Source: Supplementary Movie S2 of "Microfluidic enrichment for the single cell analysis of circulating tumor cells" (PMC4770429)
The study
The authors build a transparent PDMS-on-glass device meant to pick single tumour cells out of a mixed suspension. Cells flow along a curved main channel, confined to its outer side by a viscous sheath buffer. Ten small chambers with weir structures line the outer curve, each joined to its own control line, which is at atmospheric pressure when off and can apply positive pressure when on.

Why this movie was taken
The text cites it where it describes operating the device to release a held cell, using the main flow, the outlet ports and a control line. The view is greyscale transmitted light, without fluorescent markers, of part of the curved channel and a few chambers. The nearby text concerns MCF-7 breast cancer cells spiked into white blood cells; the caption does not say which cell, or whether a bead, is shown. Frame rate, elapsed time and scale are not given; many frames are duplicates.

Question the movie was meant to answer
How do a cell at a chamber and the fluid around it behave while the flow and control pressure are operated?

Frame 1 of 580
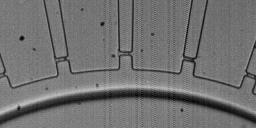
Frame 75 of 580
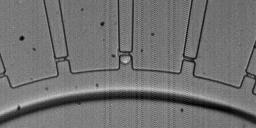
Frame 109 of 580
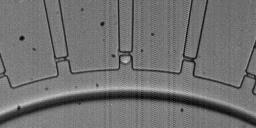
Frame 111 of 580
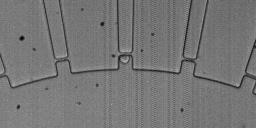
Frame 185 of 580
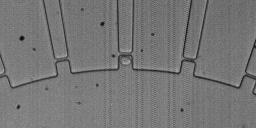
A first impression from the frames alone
The sheath boundary acts as a label-free flow meter for one cell plugging one weir. Frames: after the cell reaches the middle chamber, the boundary downstream moves away from the outer wall and stays there to frame 109, while upstream it barely moves. Inference: fluid that had left over this weir now stays in the sample stream, so the step size reports the leakage lost, and any later creep or loosening of the cell should show as a drift. The background describes the sheath only as a way to confine cells, not as a readout of occupancy or seal quality.

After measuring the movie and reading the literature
Sheath boundary reveals leakage past a trapped cell
In one filmed cell capture and six bead captures, the line between sample and sheath fluid was stepped toward the wall beside the empty trap about to be filled and the step shrank when the trap filled (nearly to nothing for the cell, to about 60% for beads), which fits a readout of fluid escaping through the trap, although that flow was never measured.

What is missing comes first: nobody measured flow in the control lines, and no cell was compared with a bead under matched conditions. Leakage as the cause is therefore inferred.

Trap chambers hold a cell against a thin slot through which fluid can escape. If an open chamber draws sample fluid away, the stream beyond it should be narrower, and plugging the slot should restore it. In the one cell capture filmed, the stream is 21.2 px wide upstream of the middle chamber and 19.6 px downstream; after capture, 21.7 and 21.5 px. Between 6 and 17% of the step is left, depending on window and tracker. Fig 3c, apparently the same event, labels only this chamber deactivated.

The timing adds detail. A dimple travels with the cell. While the cell lingers at the mouth, the downstream boundary moves toward the wall by 1.2-1.4 px. Only when the cell moves in to the weir, about frame 47, does an outward front leave the chamber, at 3.4 px per frame. Before about frame 88 the far side has not settled. Late drift is equal on both sides, so no loosening is seen.

The bead movie repeats the basic effect in six of six captures: the step sits at the chamber about to capture and drops within 1-2 frames, while other chambers stay within 0.8 px of zero. One unidentified object that passes uncaptured leaves the step unchanged. However, 52-68% of the step remains with beads. The single cell sealed better than all six beads, but session, pressure and particle size differ, so softness is a lead only. Cell-filled chambers in Fig 1b show no obvious step by eye, which closed lines would also explain.

Several results go against a simple meter. Bead-filled chambers show almost no step in later clips, although they had one at the end of their own clip, so the signal depends on more than occupancy, presumably on line state. Arrivals cause 1-2 px transients, one clip shows an unexplained jump at its end, and upstream width drifts. Methods say all ports were opened together, which does not match one step at a time.

The source paper states in words that filled chambers block flow, and I found no measurement of the boundary there. The nearest opened papers simulate trap plugging and use co-flow interfaces to estimate shear stress. The observation is sound, ordinary in principle, and new mainly as a measured per-trap step. The deciding test is to fill one vented chamber in turn with cells, soft gel beads and rigid beads of equal size at fixed pressure while measuring control-line flow.

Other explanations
1. Whole-field change in pump flow or ratio: about 5%. A common drift exists in both movies and must be subtracted, but it cannot make a step local to one chamber.
2. Body of the cell displacing fluid: real but transient. It explains the travelling dimple and probably the inward dip, not the standing pre-capture step. About 4% as main cause.
3. Control line switched at the moment of capture: about 5%. It would have to coincide with 7 of 7 captures, but line states were not recorded.
4. Stage shift, focus or splice: unlikely for main frames 1-109 (about 1%). S1 joins six clips with stage shifts up to about 5 px, so only within-clip changes were used.
5. For the cell-bead contrast only: different vent pressure, bead size, buffer, session or depth of seating instead of softness. Not excluded, together at least as likely as softness.

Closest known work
Nearest opened: PMC4661846 (passages), a simulated trap in which trap-channel velocity falls and main-channel velocity rises once a cell plugs it. Same physics; no co-flow boundary as readout and no cell-bead comparison in the passages read.
PMC9312500 (opened, a check, passages): interface position in a co-flowing channel used to estimate shear stress and pressure. Same readout principle; bulk blood, not traps.
PMC4770429 (source, opened): states blocking in words, does not measure it.
PMC6780160 (abstract opening only): weaker match.
From memory, not opened and not found in checks: Abkarian, Faivre and Stone 2006, single-cell pressure drop read from interface displacement. If recalled correctly the general idea is old.
Left as new: the localised step at one trap, its partial loss on filling, and the delayed two-front response, measured in 7 events.

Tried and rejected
The first script failed on an import. Wall fits in checks were wrong and discarded; a check only located wall points; a check refitted the wall to 0.05 px. Late drift as cell creep: rejected, both sides drift together. The cell passing the left chamber as a no-capture control: withdrawn, because that chamber shows no step of its own. Reading S1 across splices: rejected. Absolute flow from width: not attempted; using width squared changes the residual only slightly (main 0.14, beads 0.59-0.71). S1 contents are taken to be beads from the text and their look in Fig 3a.

